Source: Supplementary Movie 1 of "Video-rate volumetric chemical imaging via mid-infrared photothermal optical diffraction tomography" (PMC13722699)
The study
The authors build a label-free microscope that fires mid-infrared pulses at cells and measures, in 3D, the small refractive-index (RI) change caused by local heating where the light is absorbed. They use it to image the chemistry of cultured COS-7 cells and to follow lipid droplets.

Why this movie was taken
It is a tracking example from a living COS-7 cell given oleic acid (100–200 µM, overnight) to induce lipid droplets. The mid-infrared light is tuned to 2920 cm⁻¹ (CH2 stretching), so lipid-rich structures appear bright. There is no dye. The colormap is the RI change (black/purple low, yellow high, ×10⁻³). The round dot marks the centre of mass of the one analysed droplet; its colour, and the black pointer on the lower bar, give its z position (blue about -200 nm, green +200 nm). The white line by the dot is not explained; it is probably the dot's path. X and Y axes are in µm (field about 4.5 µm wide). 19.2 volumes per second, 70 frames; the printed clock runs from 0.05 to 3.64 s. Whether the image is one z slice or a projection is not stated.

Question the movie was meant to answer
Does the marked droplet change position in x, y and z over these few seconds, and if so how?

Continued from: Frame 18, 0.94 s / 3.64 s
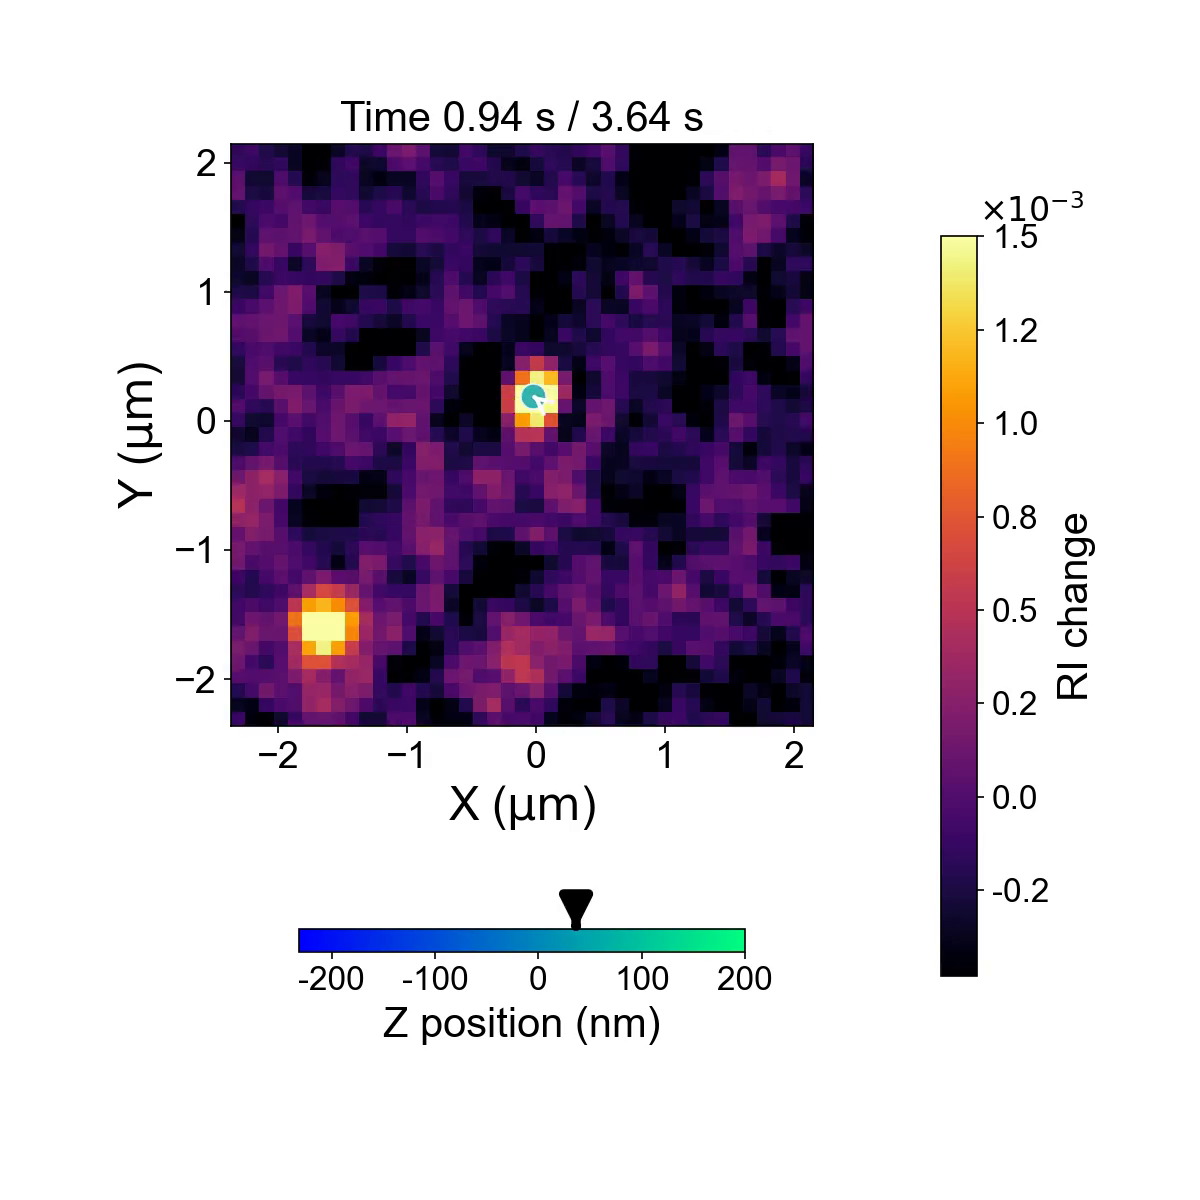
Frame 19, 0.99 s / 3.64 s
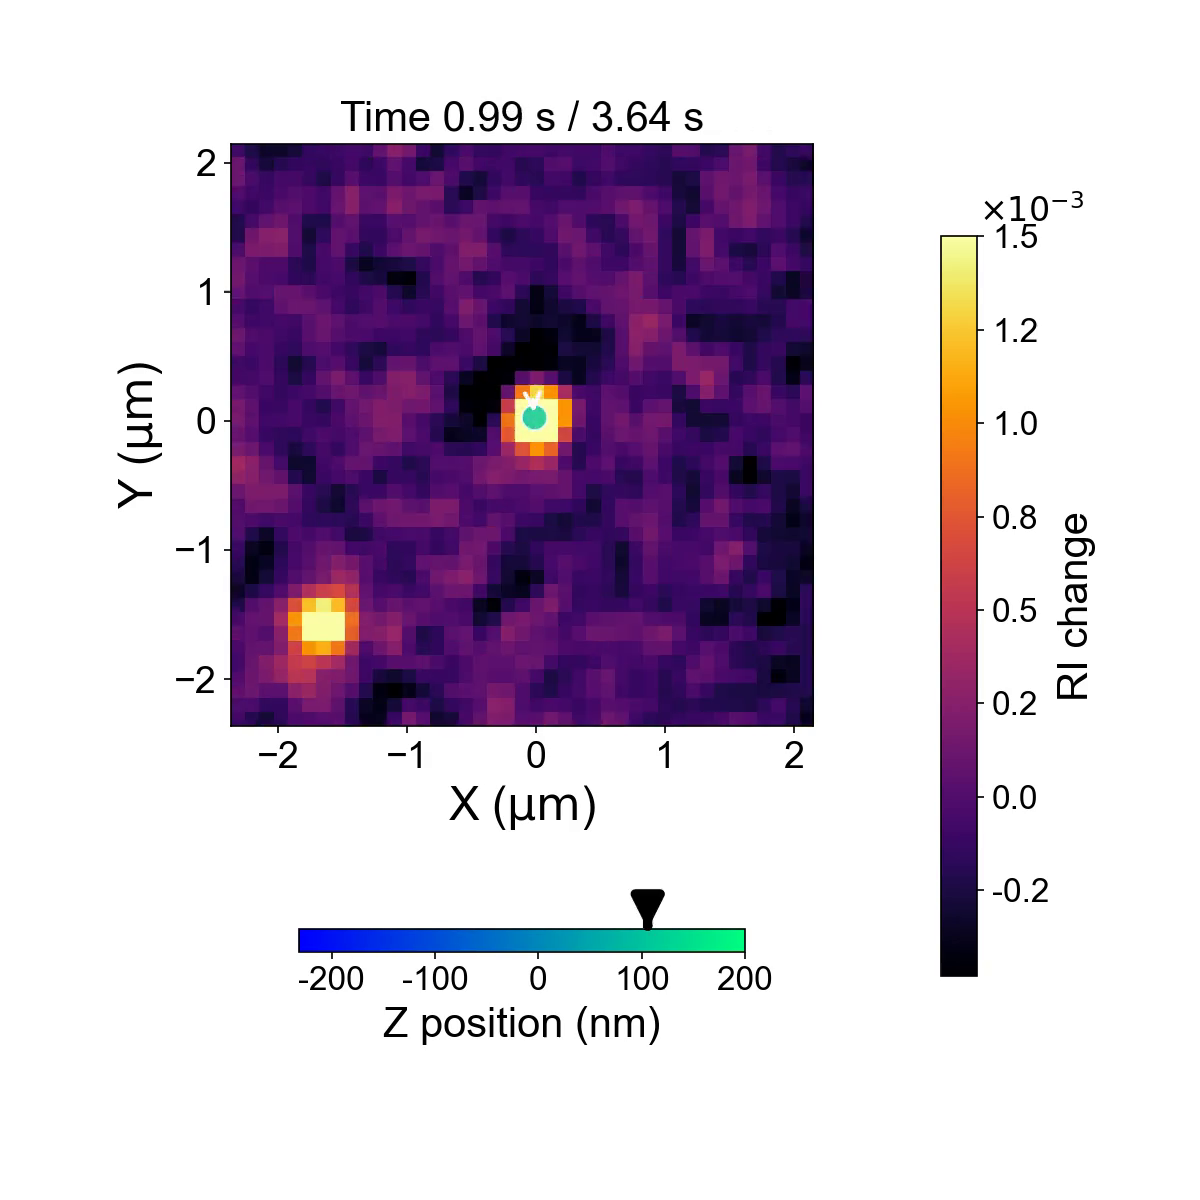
The droplet snaps back, undoing in one volume the lateral progress it made over the previous four. Its centre moves about 0.16 µm, almost opposite to that slow run, and ends within roughly 0.03 µm of the origin. This weakens the suggestion of motor transport: any run was short and left no lasting displacement. A slow outward creep followed by a quick return could be recoil of a stretched tether or cytoskeletal mesh, perhaps after a motor let go, but random thermal steps can give the same sequence.

The droplet's CH2-rich footprint shifts about 0.15 µm the same way, while the second droplet moves slightly the other way if at all, so shared drift is unlikely to explain the return. In z the centre rises from about +35 to +105 nm, the highest point so far, though only about 20 nm above the earlier peak.

The droplet regains its earlier size as the background brightens, supporting the view that its apparent shrinkage was not lipid loss. The weak patch between the droplets has faded, so it was probably noise or briefly in focus.

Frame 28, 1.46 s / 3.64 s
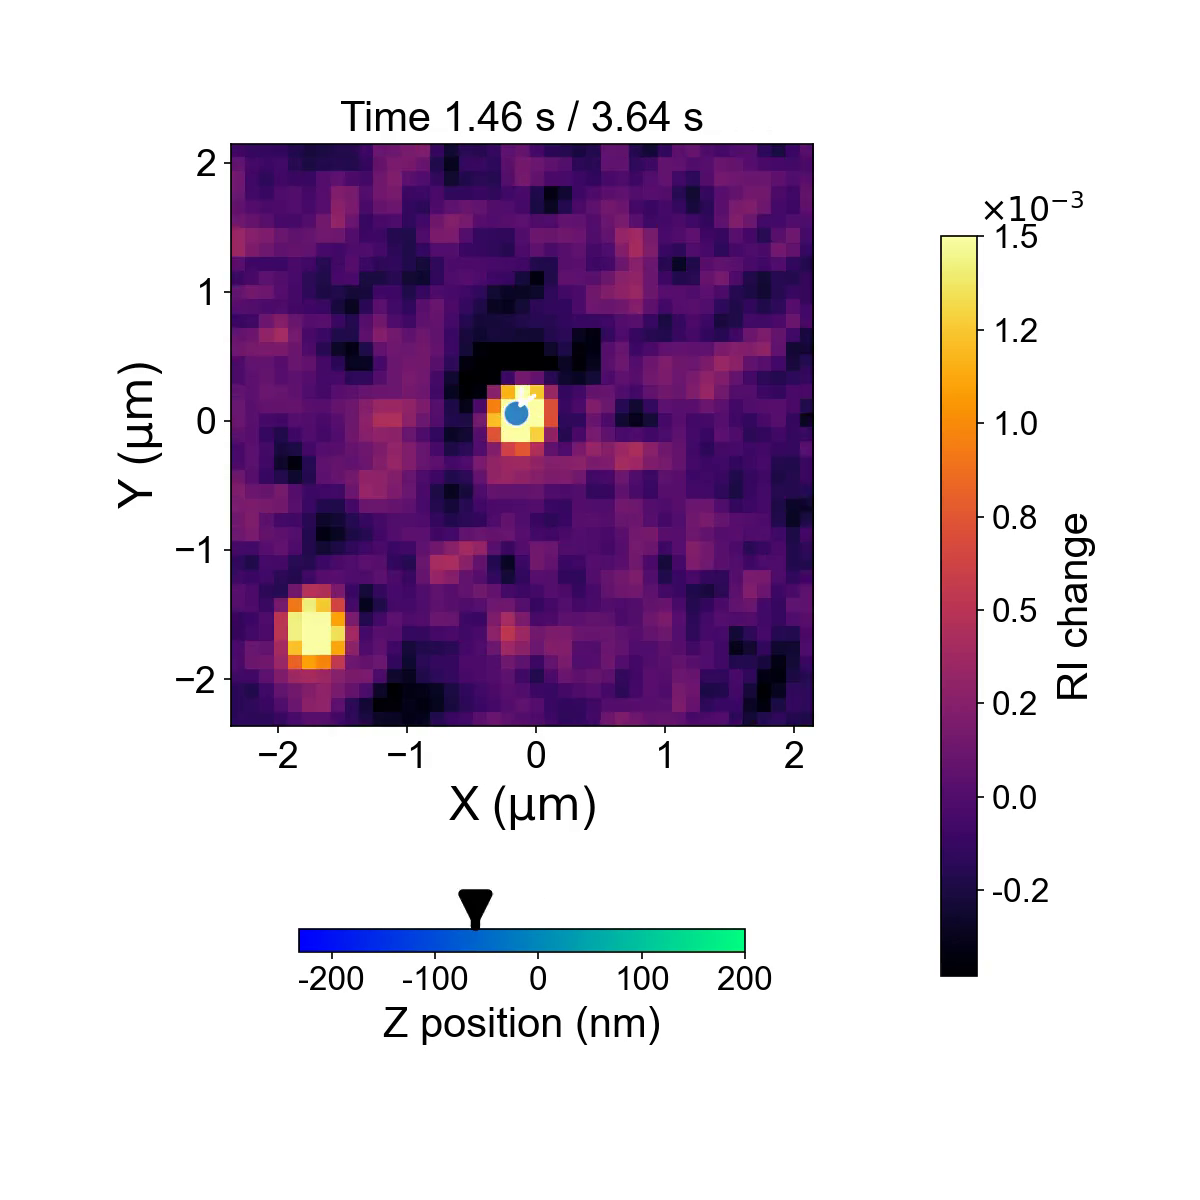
The droplet is still wandering within a small region of cytoplasm, with no sustained run. Its centre steps to and fro by 0.1-0.2 µm at most volumes and by about 0.24 µm at 1.30 s, then comes back. It ends about 0.2 µm from where it lay at the start and 0.16 µm from the origin. The CH2-rich footprint moves more smoothly, climbing by almost 0.2 µm along one direction by 1.40 s and dropping back nearly as far in the last volume. After 1.4 s of such excursions, a loose tether or cytoskeletal cage looks more likely than steady kinesin or dynein transport, though slow diffusion in viscous cytoplasm still fits.

The climb is the droplet's own, since the second droplet mostly jitters in place. In the last step both droplets move in roughly the same direction, so shared drift may add to that displacement.

In z the centre jumps to about +190 nm at 1.04 s, falls some 270 nm in the next volume and dips to about -170 nm at 1.30 s, ending near -60 nm without a trend. The fall would be about 5 µm/s, too fast for typical motors, so it is either free rattling within the pocket or axial error. Both droplets keep their lipid signal.

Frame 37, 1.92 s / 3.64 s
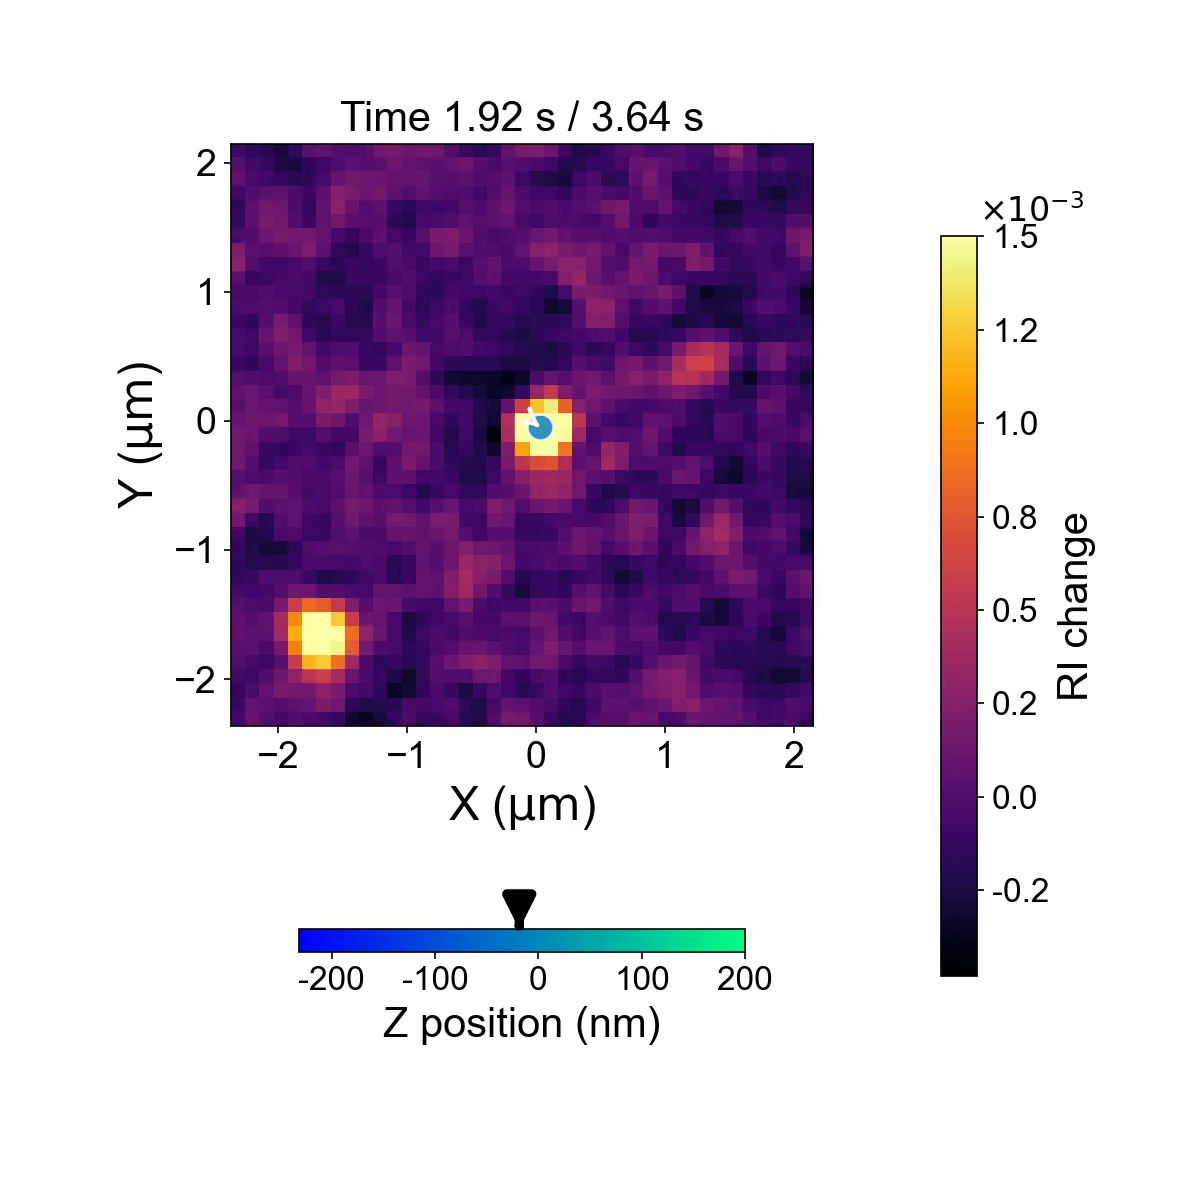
The droplet makes a wider excursion, then returns past its starting point, so any pocket or tether holding it is looser than the earlier steps implied. Its centre reaches about 0.32 µm from the origin at 1.61 s, and comes back about 0.25 µm in the very next volume. It then moves back more slowly, ending at 1.92 s about 0.06 µm from the origin. The outermost point is probably somewhat exaggerated, since the centre there sits almost 0.1 µm off the middle of the CH2-rich footprint.

The footprint still travels about 0.3 µm back while the second droplet moves only about 0.06 µm, so most of this motion is the droplet's own. Its first jump, about 0.2 µm in 0.05 s, would be near 4 µm/s, faster than typical motors; elastic recoil or thermal motion fits better. The remaining return, about 0.2 µm in a quarter of a second, could be a short motor pull, but recoil or diffusion in a viscous cytoplasm fits too. In z it swings between about -135 nm (1.87 s) and +120 nm, ending near -20 nm without a trend.

Both droplets keep their lipid signal. The weak far-side spot, about 1.4 µm away, is present in most of these volumes at nearly the same place, so it is probably a small droplet or lipid-rich membrane rather than noise.

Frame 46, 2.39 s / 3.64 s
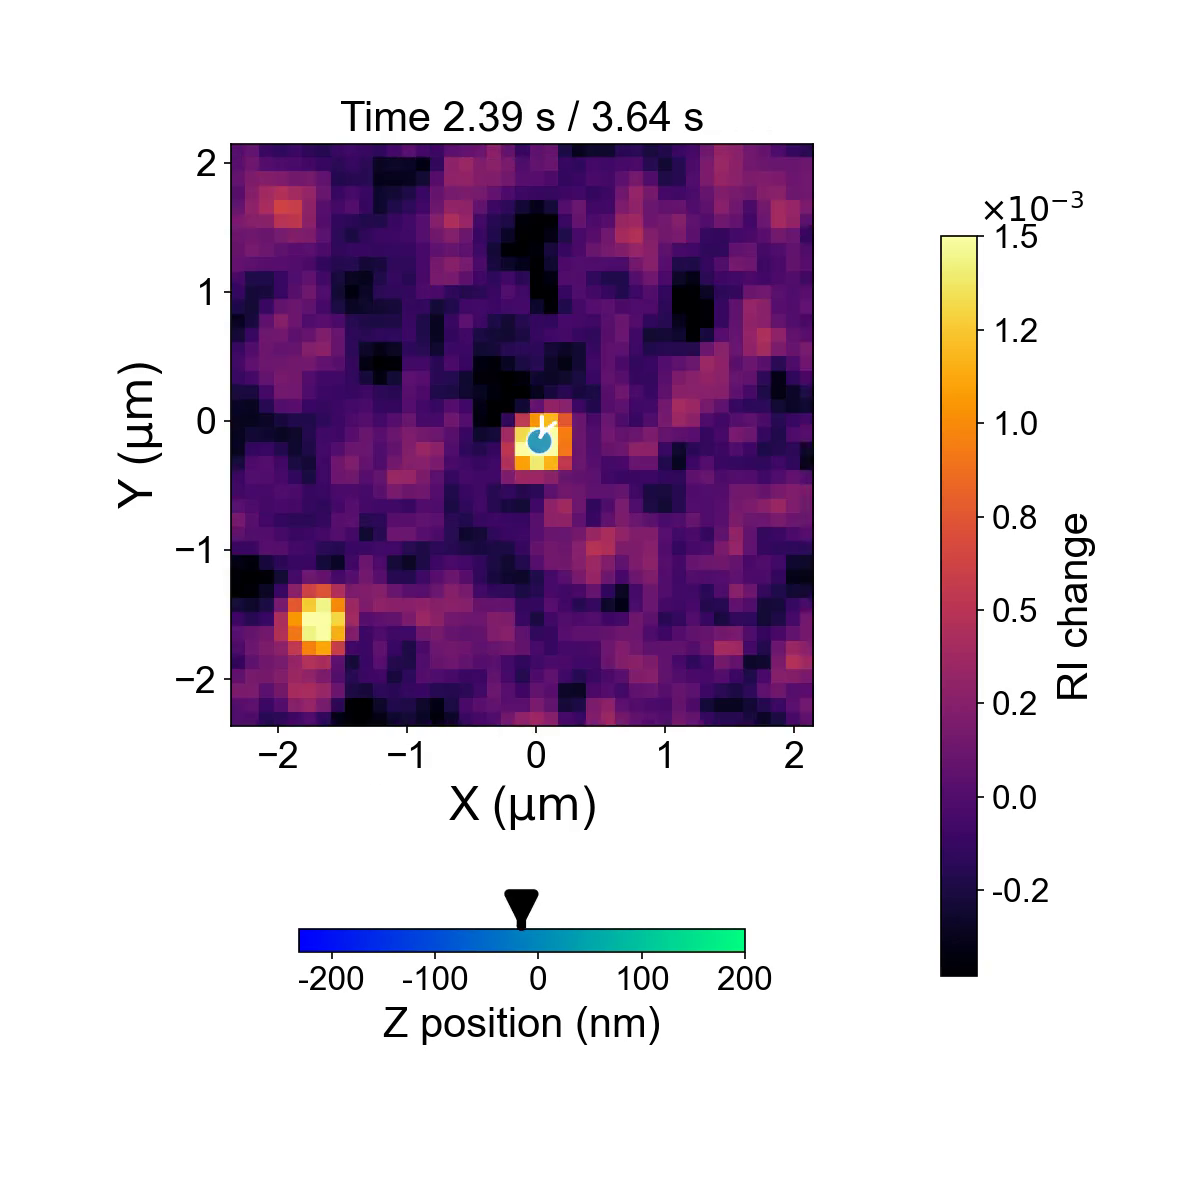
The droplet stays within its local patch of cytoplasm, and its jostling is gentler than in the wide excursion before. Its centre drifts about 0.18 µm one way from 2.03 to 2.24 s, then turns back, ending about 0.11 µm from where the interval began and 0.16 µm from the origin. That drift, near 0.9 µm/s, could be a brief motor pull, but its quick end and reversal fit thermal motion in a viscoelastic, confining cytoplasm or on a loose tether just as well.

Its CH2-rich footprint follows the drift while the second droplet does not, and by the end the two have shifted slightly toward each other, so shared drift cannot account for this. In z the centre rises to about +130 nm at 2.03 s, falls to about -80 nm by 2.18 s, rises again to about +65 nm and returns to -15 nm, with no net change.

The weak spot 1.3-1.5 µm away recurs in nearly the same place, shifting by 0.1-0.2 µm, until the last volume. It is more probably a real small droplet or lipid-rich membrane, perhaps now out of focus, than the noise first suspected.

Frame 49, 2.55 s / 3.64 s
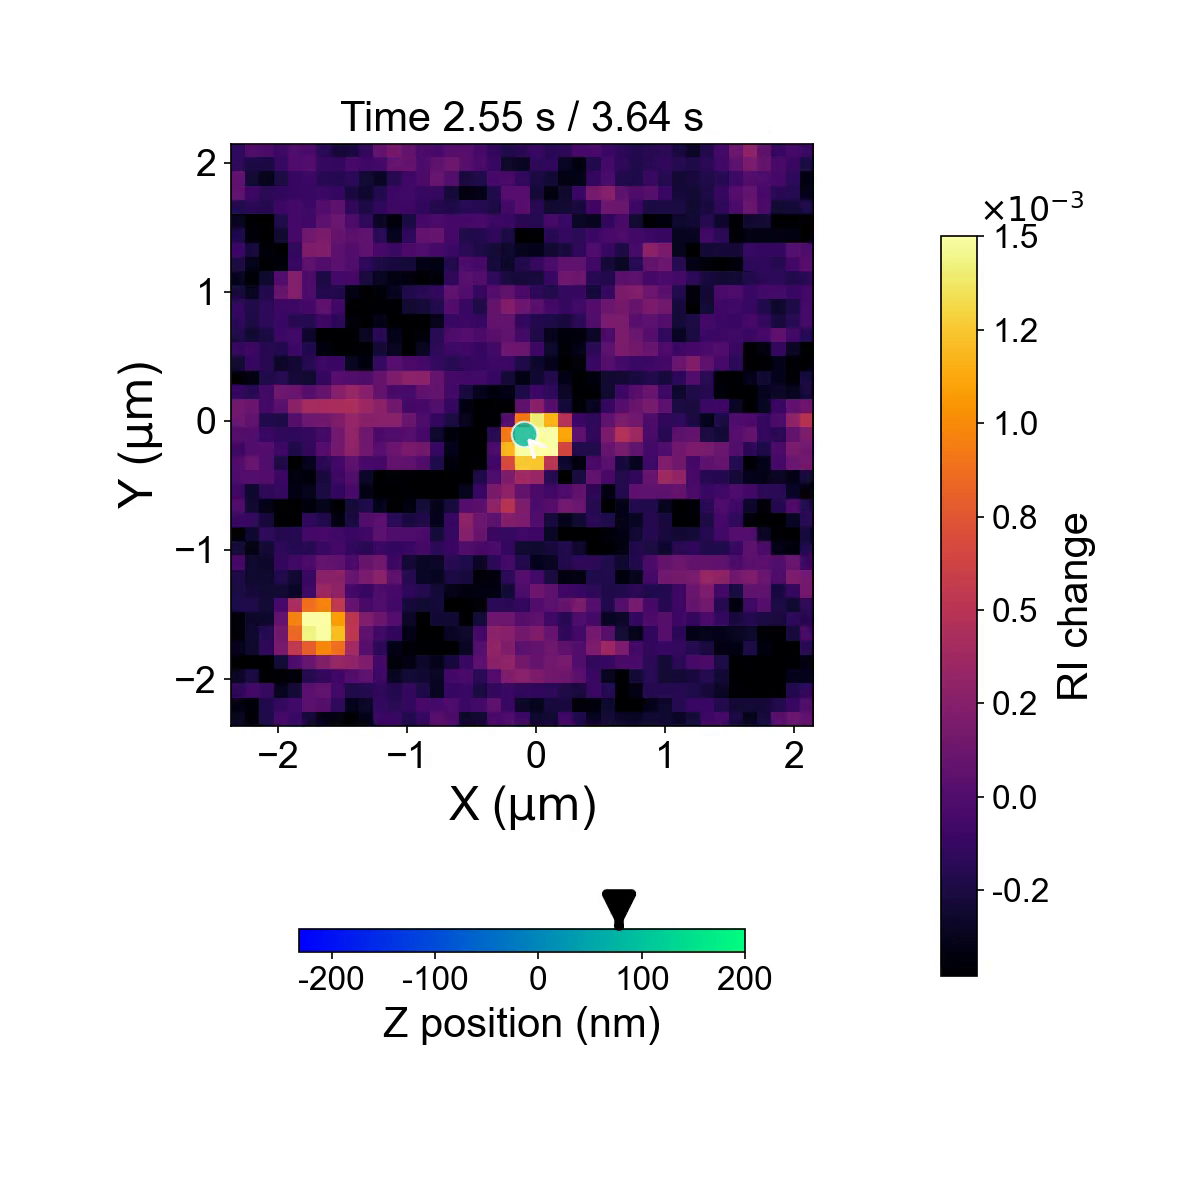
The droplet hardly moves sideways through most of this interval, as expected for a particle held in viscoelastic cytoplasm or on a loose tether. Its centre takes two steps of about 0.05 µm, then one of about 0.13 µm, ending roughly 0.14 µm from the origin. That last step is probably overstated: the CH2-rich footprint moves less than a pixel, leaving the centre about 0.1 µm off its middle. No motor run is evident.

The depth trace is livelier, going from -15 to +130, back to -15, then to +80 nm. Swings near 150 nm per volume imply about 3 µm/s, so axial error probably contributes, though real bobbing within a pocket is possible. They stay within the earlier range.

The second droplet stays put; its signal briefly spreads obliquely, then becomes compact again, so this is not evidence of fusion or growth. A weak spot about 1.3 µm from the marked droplet appears in one volume only. It may be the earlier recurring structure crossing focus, but noise remains possible.

